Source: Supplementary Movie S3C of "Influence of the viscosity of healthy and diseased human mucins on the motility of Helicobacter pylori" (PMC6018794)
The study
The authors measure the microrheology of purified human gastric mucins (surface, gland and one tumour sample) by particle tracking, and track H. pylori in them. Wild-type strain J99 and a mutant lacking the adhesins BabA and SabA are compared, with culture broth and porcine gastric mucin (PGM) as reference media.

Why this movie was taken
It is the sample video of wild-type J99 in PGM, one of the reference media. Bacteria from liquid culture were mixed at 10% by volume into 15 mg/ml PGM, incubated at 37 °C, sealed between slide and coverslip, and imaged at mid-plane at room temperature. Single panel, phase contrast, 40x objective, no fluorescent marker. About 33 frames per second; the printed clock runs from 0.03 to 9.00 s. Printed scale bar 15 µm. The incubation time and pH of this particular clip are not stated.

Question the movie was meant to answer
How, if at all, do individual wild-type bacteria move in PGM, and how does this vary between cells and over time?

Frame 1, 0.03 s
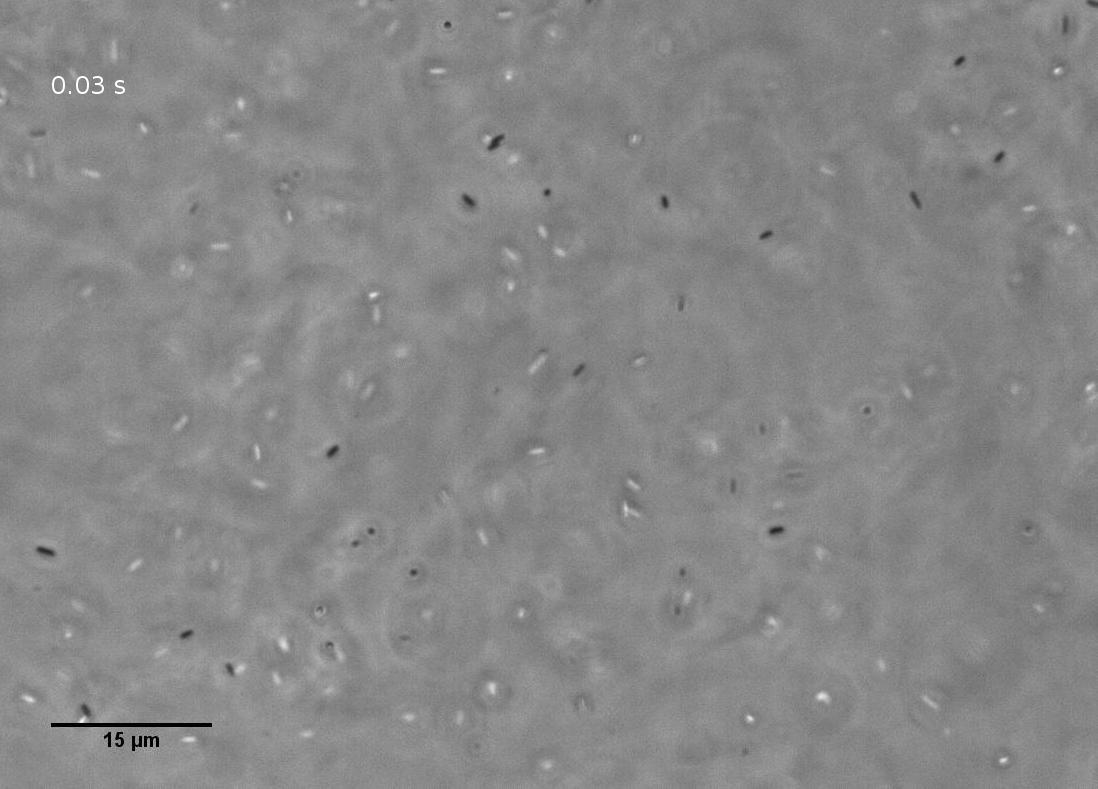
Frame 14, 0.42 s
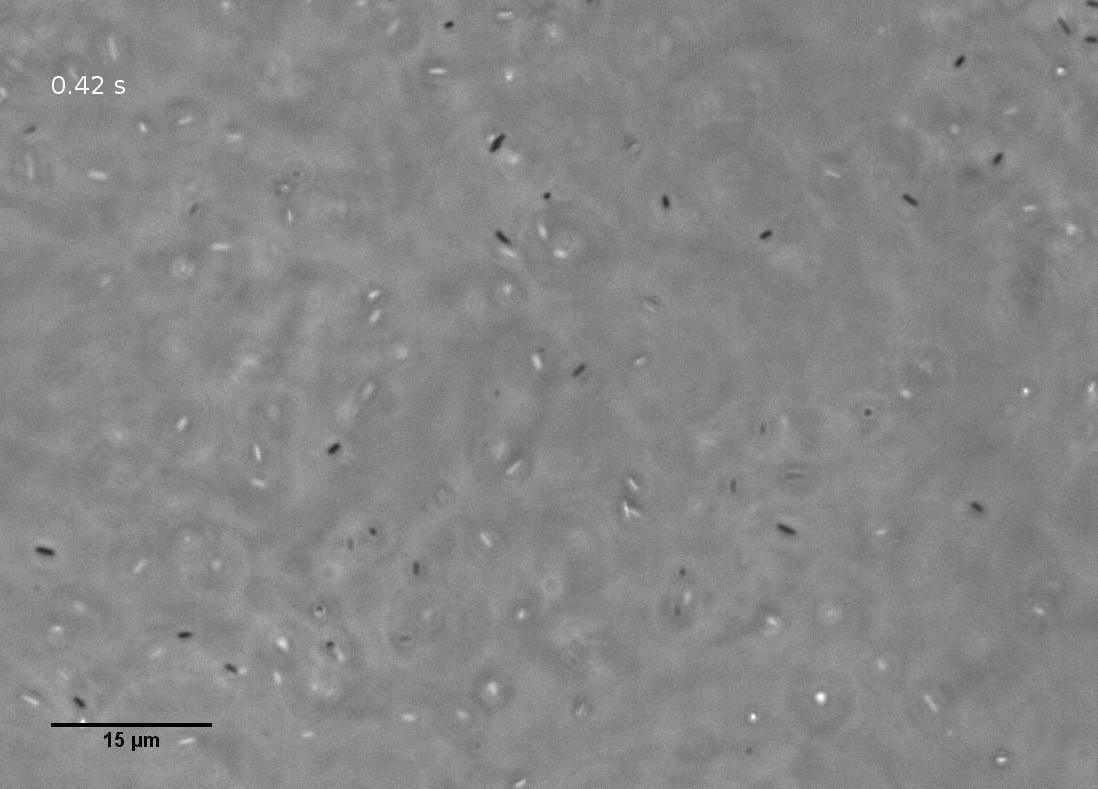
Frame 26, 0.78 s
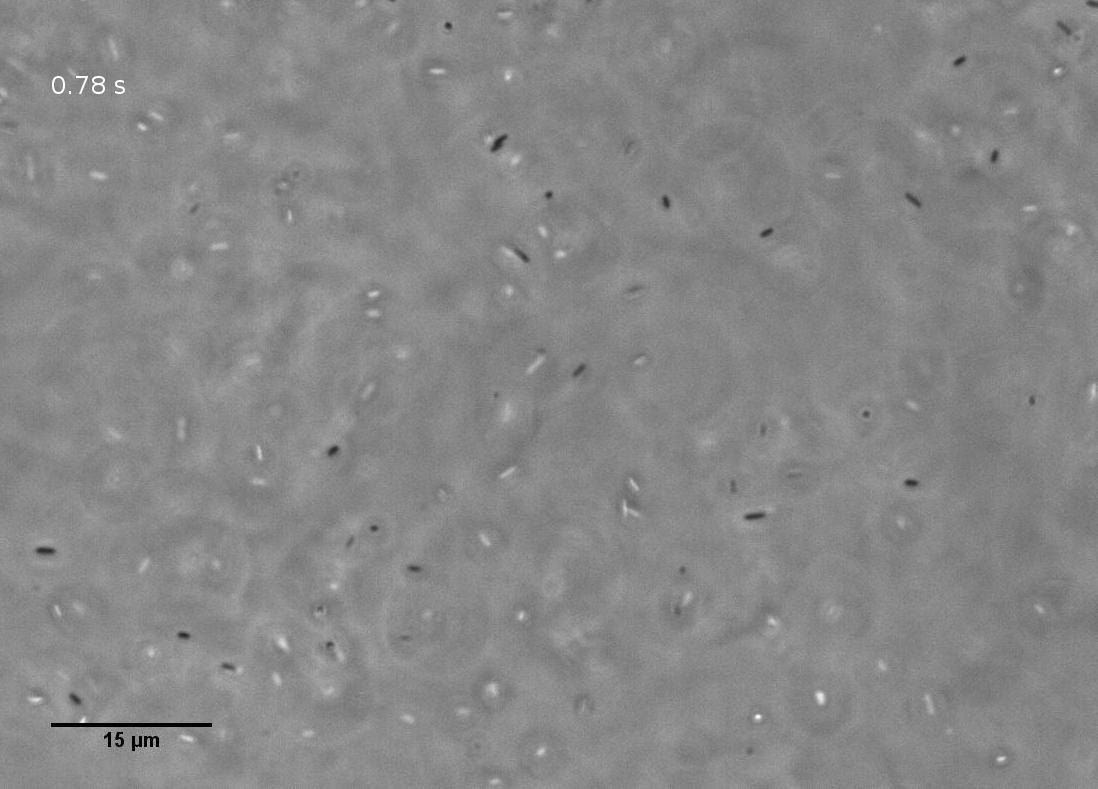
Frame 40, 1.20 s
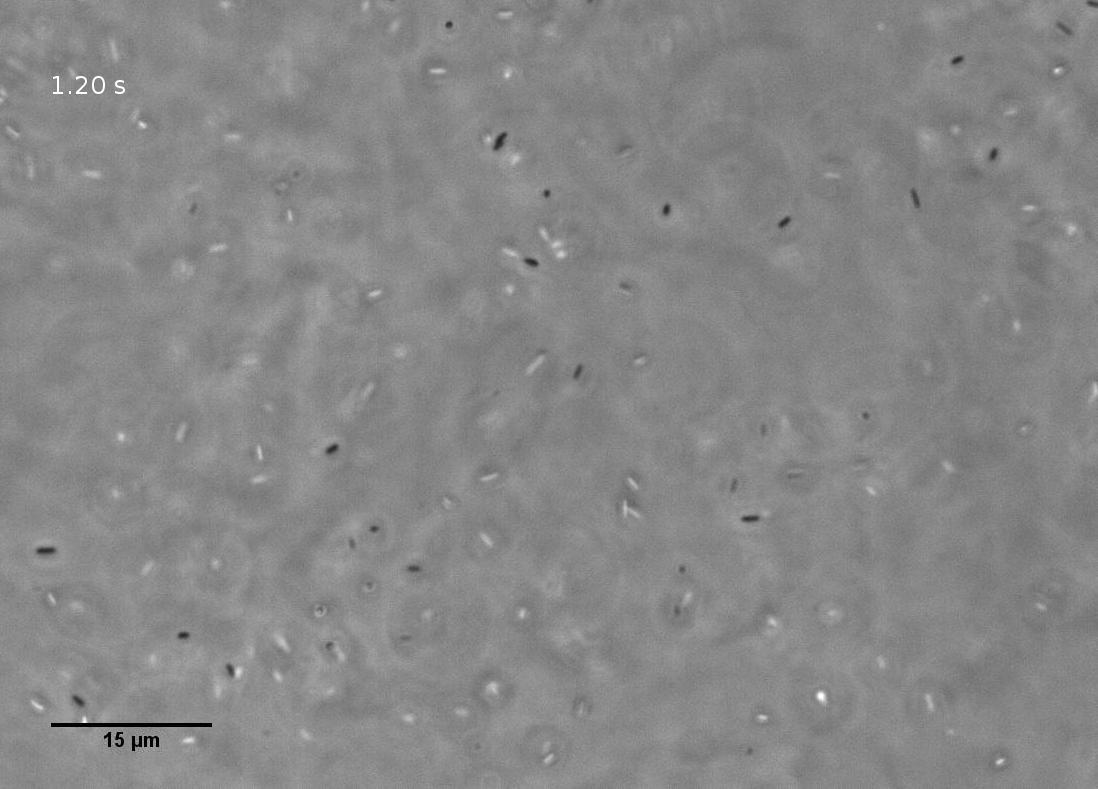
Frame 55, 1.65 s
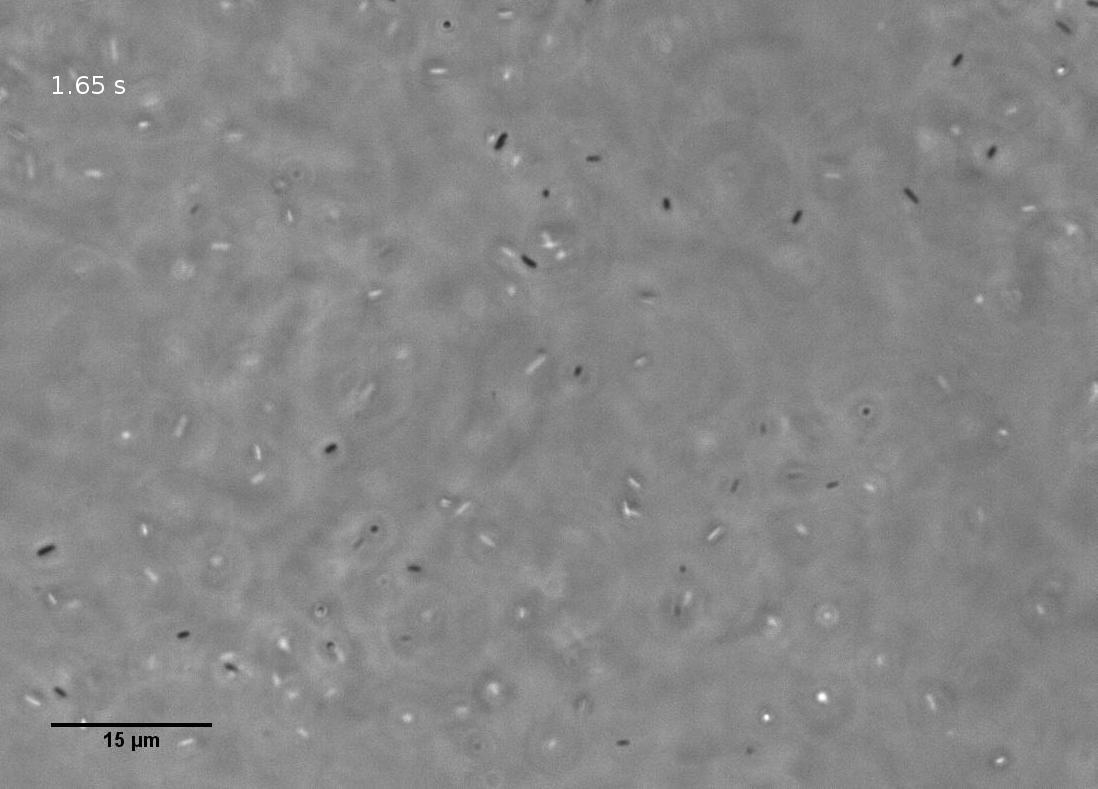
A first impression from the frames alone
One cell swims, is held, and leaves again several times, mostly without losing its heading. The notes describe pieces of this path as separate cells, but the sheets link them into one sharp, dark, nearly continuous track. The rod runs toward the bright group at about 12 µm/s. It slows in steps (about 10, 4-5, then 3 µm/s) and is held from about 1.2 to 2.8 s while its axis rocks through large angles. It then leaves at about 10 µm/s within a few degrees of its entry heading. It slows again by 3.84 s and creeps at only about 1 µm/s until about 6.5 s, still in focus. It then speeds up to about 8 µm/s, slows, and stops again near 8.43 s. Net travel is close to 30 µm with no clear reversal in the sampled frames. The gradual slowing looks like a cell pushing into stiffer or stretching mucin rather than a motor turning off. Keeping the heading after nearly 2 s of rocking suggests a memory outside the body angle, such as a channel in the mucin, a tether at one pole, or flagella that stay threaded through the mesh. The slow creep may be a third state between running and stopping. Chance recovery of the heading is possible in one cell.

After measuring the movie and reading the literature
A stomach bacterium stops and restarts in mucin
One Helicobacter pylori cell in pig stomach mucin swims, is held in place for about 1.5 seconds while its body rocks around its line of travel, and then swims on along almost the same line, but its next slowing turns it by about 30 degrees and other cells often turn back after stopping.

The cause of the holds could not be tested: flagella and mucin are invisible, and two indirect tests of motor activity gave no support. What follows is one cell's behaviour with a small count around it.

The rod is one cell, tracked in 300 of 300 frames without a jump above 0.6 µm and with negligible drift. It ran at about 12 µm/s, slowed, and was pinned for about 1.5 s (frames 40-90). It left at about 10 µm/s, slowed again near 3.8 s, moved slowly until about 6.3 s, ran at 4-7 µm/s and stopped near 8.5 s. Net travel was 29.7 µm along a 30.6 µm path.

The first hold is as described: entry 45.5°, exit 43.4°, though the last nine frames before it headed 27°. Heading was not kept each time. The next slowing turned the cell by about 30°, the last stop has no exit, and the slow stretch is uneven, at 0.7, 2.1 and 0.6 µm/s.

The rocking does not erase the body's direction. The axis averaged 42° in the hold, with 88% of frames within 30°, while the cell tilted in depth. A memory outside the body is not needed. A restoring constraint is an inference from the stable mean and short correlation time, not a test.

During the creep another cell passed in the same direction at about 11.6 µm/s, within 0.8 µm in projection but at another depth. This argues against bulk viscosity as the cause. It fits a local obstacle and a slowdown within the cell equally well. I favour local trapping (about 50%) over motor slowing (about 30%).

Across this movie 3 of 6 strict stops kept the line (8-22°) and 3 of 6 did not (103-180°). For holds of 0.3 s or more, only 1 of 5 over six movies kept it, this cell. A looser speed limit gives 4 of 8 here and 2 of 3 in the mutant's PGM movie. So keeping the line is one outcome, not a rule, and it does not need the two adhesins.

The source paper notes varying speeds and plots WT PGM reorientation angles with peaks near 0° and 180°. I found no description of holds; Fig. S5 was not viewed. The nearest paper opened describes J99 stuck by body, flagella or pore in PGM. Hopping and trapping is known for E. coli in hydrogels, and tunnels with reversal in mucus. What is left as new is one run-hold-run record with headings: a good example of a known kind.

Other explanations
1. Motor slowing or pausing, body held passively: about 30%. FOR: creep c and the final stop are quiet (0.06-0.08 rad per frame against 0.22 in hold 1); hold-1 rocking is no larger than in some immobile rods; the passing cell's normal speed fits too. AGAINST: nothing decisive; quiet stops could also mean tighter confinement.
2. Out-of-plane swimming mistaken for a hold: about 8%. FOR: strong tilt in hold 1. AGAINST: in sampled frames it stays dark (peak darkness 65-91), whereas the passing cell changed contrast with depth.
3. Adhesion by BabA/SabA, a subtype of trapping: about 5%. AGAINST: the mutant lacking both also makes short same-direction stops in PGM. Too few for a test.
4. Identity swap, drift or splice: under 3%.
5. Chance recovery of heading: cannot be excluded for 1 hold. Across cells exits are mixed: 11°, 22°, 8° against 171°, 180°, 103°.

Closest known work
Nearest: PMC10673263 (opened): same group, J99 in PGM at set pH; cells stuck by flagella, by body, or confined in pores, rotating or weakly reorienting. Same: strain, medium, pinned rocking cells. Left as new: one cell followed from run into hold and out again with headings, not found in the passages read.
PMC6502825 (opened): E. coli in hydrogel packings hop and are transiently trapped, trapped bodies keep reorienting. Same: run-trap-run. Differs: exit in a different direction after unbundling; here the first exit keeps the line.
PMC6609767 (opened): bacteria in cervical mucus slow, stick, burrow tunnels lasting seconds and reverse along them; wobble period 0.6 s. Differs: they leave backward.
PMC10058440 (opened): review; run-reverse-reorient, straighter tracks in mucin, stuck cells at low pH.
PMC7834020 (opened by keyword only): no match for 'pause', 'stop' or 'same direction'.
PMC6158295 (not opened; H. suis wrapped flagella, search result).

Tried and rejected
Identity swap, drift, duplicated frames: rejected. Rotation frequency in hold 1: peak near 2.9 Hz in length and axis, not above AR(1) noise. Motor-on test by orientation against centroid steps: immobile rods similar, so no support. Entry against exit headings: 3 of 6 strict stops kept the line, threshold-dependent; the loose criterion also listed drifting or Brownian cells in broth and human mucin, including some small-angle 'exits' (for example WT BB10 0.66 s, 7°; mutant HM3NG 1.11 s, 14°), so a 3 µm/s run on both sides was required. Shared tracks as sign of a channel: minimum projection seen by eye only, not tested. Not possible here: labelled flagella, beads, depth of the passing cell.

